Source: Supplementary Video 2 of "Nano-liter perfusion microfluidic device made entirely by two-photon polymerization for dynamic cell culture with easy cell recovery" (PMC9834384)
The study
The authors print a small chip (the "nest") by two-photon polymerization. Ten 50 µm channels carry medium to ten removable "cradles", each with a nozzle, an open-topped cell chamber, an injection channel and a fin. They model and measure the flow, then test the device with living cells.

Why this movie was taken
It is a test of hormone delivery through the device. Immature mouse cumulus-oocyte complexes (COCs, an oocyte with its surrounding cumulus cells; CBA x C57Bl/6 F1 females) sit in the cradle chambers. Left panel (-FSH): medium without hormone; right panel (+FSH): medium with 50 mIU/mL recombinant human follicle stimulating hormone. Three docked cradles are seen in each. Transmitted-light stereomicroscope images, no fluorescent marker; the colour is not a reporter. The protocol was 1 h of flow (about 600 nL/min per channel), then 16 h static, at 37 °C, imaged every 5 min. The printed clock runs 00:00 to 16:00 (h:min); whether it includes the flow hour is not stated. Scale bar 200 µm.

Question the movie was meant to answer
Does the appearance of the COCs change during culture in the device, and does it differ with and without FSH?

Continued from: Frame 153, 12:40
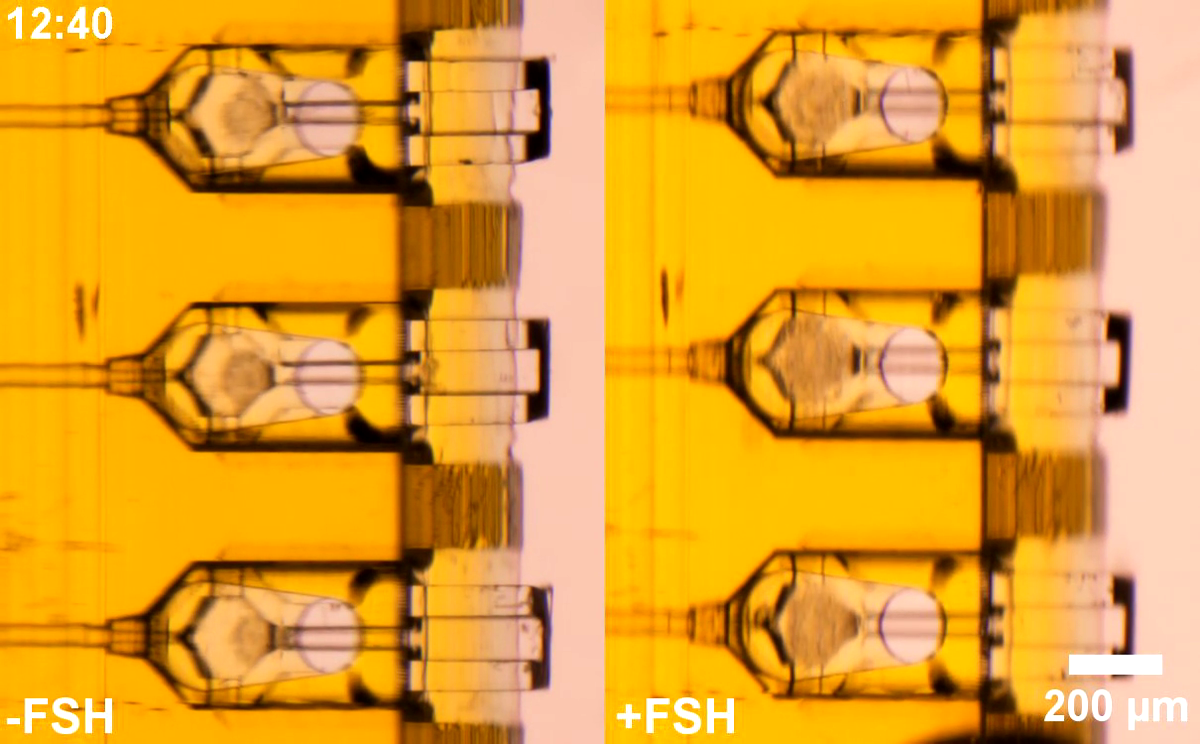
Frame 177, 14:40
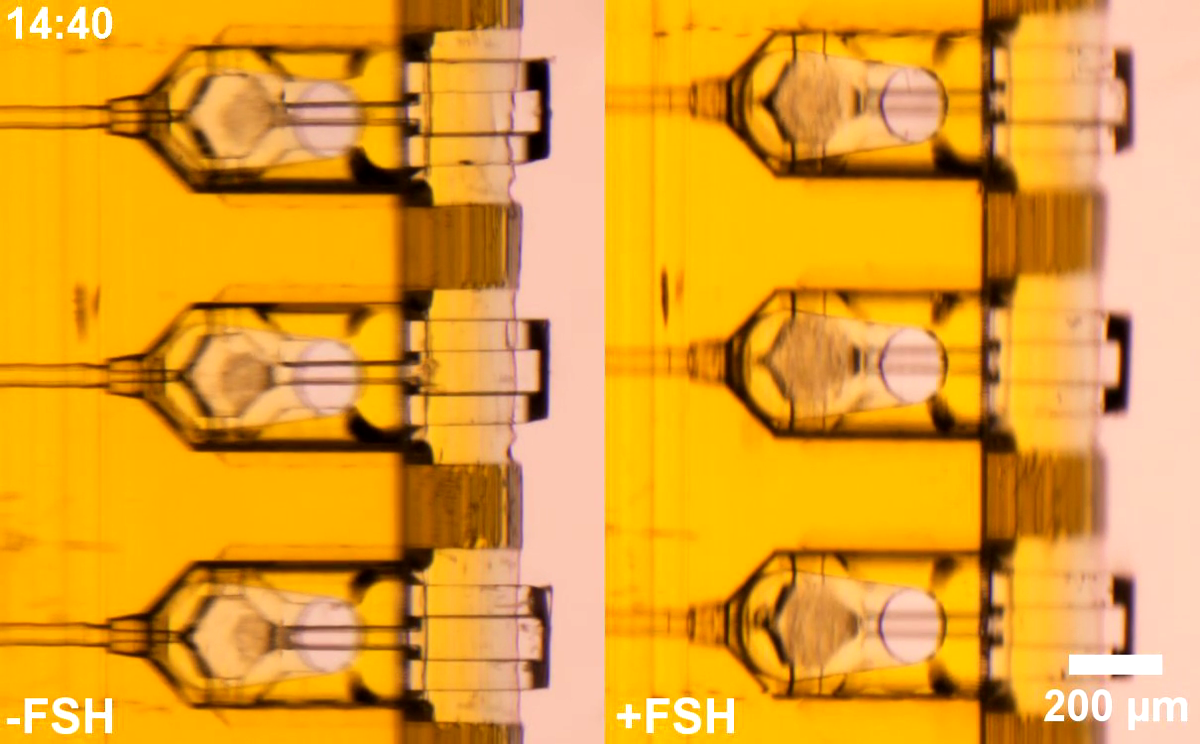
The upper +FSH complex shifts within its chamber while the other two hold their expanded state. From about 13:00 the expanded mass slides toward the nozzle: its inner texture moves about 11 µm, its trailing edge withdraws and leaves a clear gap at the opposite end, and its leading side presses into the angle beside the nozzle. It moves as one body, so the gel is probably cohesive enough to carry its cells with it. Gel adhering to the nozzle-end walls, loss of grip at the other end, or slow medium movement could each cause the shift; the frames do not say which.

The middle and lower complexes barely change their outlines, and no mass of cells is seen to drift away, so the gel is keeping the cells apart rather than collapsing. In other mouse work, Has2 and related transcripts fall gradually after about 4-8 h and expansion slows [PMC10239409], which could explain this plateau. Confinement by the walls, with unseen swelling upward, remains as likely.

The -FSH complexes are still rounded and small, so long culture alone does not trigger expansion here. A faint rounder zone also shows within the middle and lower ones, perhaps the oocyte.

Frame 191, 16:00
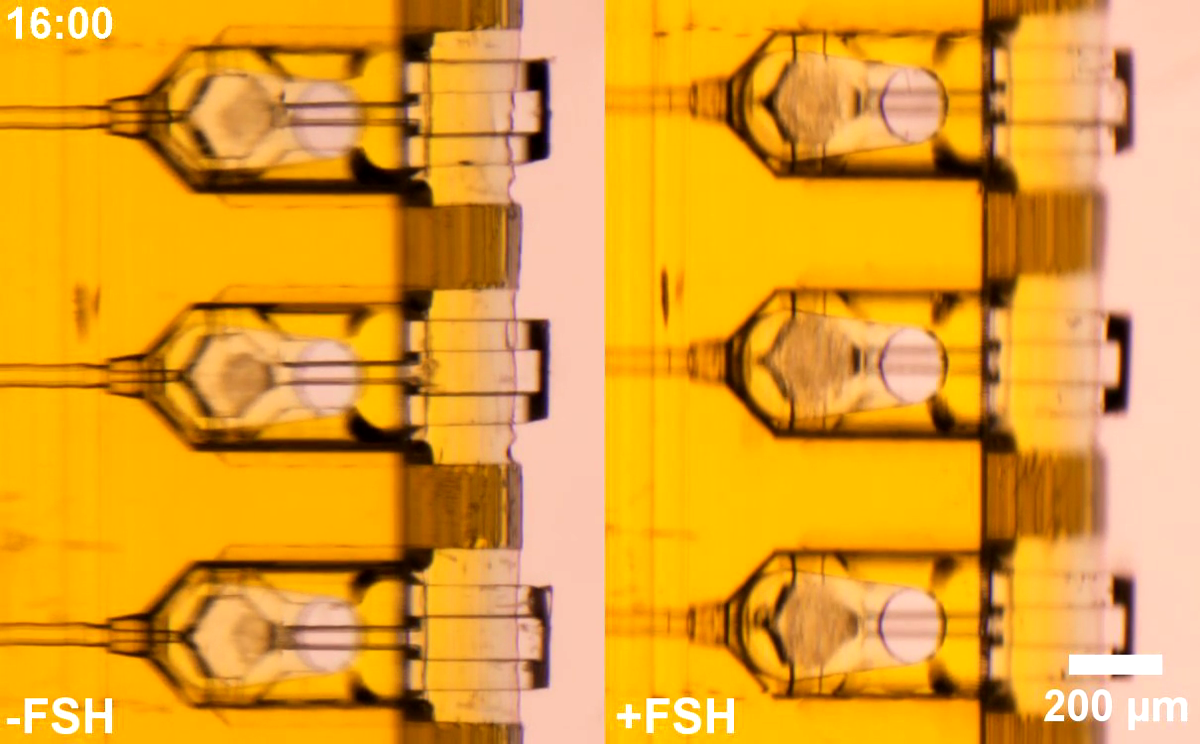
The +FSH cumulus cells end the culture still held apart in an expanded mass, with little visible change over this last 80 minutes. The middle and lower complexes fill most of their chambers, about 165-175 µm along the chamber and more across, and the upper one stays pressed toward the nozzle with the gap behind it. The -FSH complexes stay rounded, at about 120, 120 and 95 µm, all smaller than they began. The matrix has therefore neither collapsed nor shed a visible mass of cells.

Over the whole movie, the cumulus widened in all three +FSH complexes and in none of the controls, which instead narrowed. Widening began after a lag of about 2-3 hours in the upper and middle complexes, and later in the lower one. That is the pattern expected if FSH reached the cumulus cells and switched on hyaluronan production, so the device probably delivered active hormone. Hyaluronan itself was not stained, and three complexes per group is a small sample.

Wall confinement leaves the final extent of swelling uncertain. Expansion also does not show that the oocytes matured: neither nuclear envelope breakdown nor a polar body can be seen in either medium.

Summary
A cumulus-oocyte complex is an oocyte wrapped in cumulus cells that carry FSH receptors. In other mouse work, FSH raises cAMP in these cells, then EGF-like signalling and Has2 expression lead them to secrete hyaluronan, whose cross-linked gel swells and pushes them apart. At 00:00 all six complexes were compact, granular and about 120-135 µm in mean width. The -FSH complexes narrowed, mostly in the first four hours, and then stayed rounded, ending at about 120, 120 and 95 µm. The +FSH complexes held their size for about 2-3 hours, a lag that fits a response needing new gene expression, then began to swell and became slightly denser to light. The middle one led, reaching about 145 µm by 05:45 and 155-160 µm by 08:45; its free edge advanced at about 4 µm per hour. By 10:45 all three were clearly larger, and by 12:40 they filled much of their chambers, with the middle one clearly paler than at the start. Between about 13:00 and 14:40 the expanded upper complex slid some 11 µm toward the nozzle. The masses then held to 16:00 without visibly collapsing or shedding a mass of cells. Gel production is inferred, because hyaluronan was not stained.

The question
Yes: the complexes changed during culture, and the change differed with FSH. All three +FSH complexes spread, while all three controls stayed compact and shrank slightly. The frames at 00:00 and 01:55 show the state before swelling, 03:45 and 06:45 the early difference, and 12:40 and 16:00 the group-wide one. The movie answers the visible question clearly for these six complexes, and supports delivery of active hormone by the device. It only partly answers how strong or reliable the response is: there are three complexes per group, chamber walls limit width, and height is unseen. It does not show oocyte maturation.

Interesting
1. The +FSH complexes responded at different times: the upper and middle ones began to widen between about 02:15 and 03:00, the lower one only slightly from about 03:30 and mainly after 07:00. Cumulus cell number, receptor level or local hormone supply could differ. I am fairly sure of the order of the middle and lower complexes, not of the cause. Swapping cradle positions, counting cumulus cells and tracing flow with a dye would help.

2. The expanded cumulus took the shape of the chamber, and its outline changed little after about 12:40, except that the upper complex slid toward the nozzle as one body. This suggests a soft, cohesive gel limited by the walls, or matrix synthesis that has ended; adhesion to one wall or slow medium movement could explain the slide. The slide and plateau are fairly sure; their causes are open. Wider chambers, side-view imaging and hyaluronan staining or hyaluronidase treatment could separate these.

3. The -FSH complexes narrowed, by about 7-10% in the upper and middle ones and about 20% in the lower. Tighter cell packing, loss of loose outer cells or settling could explain it. I am fairly confident for the middle and lower ones, because they remain smaller when the cradle is as sharp as at the start; the upper one is close to the edge blur. Membrane and death dyes would test the cause.

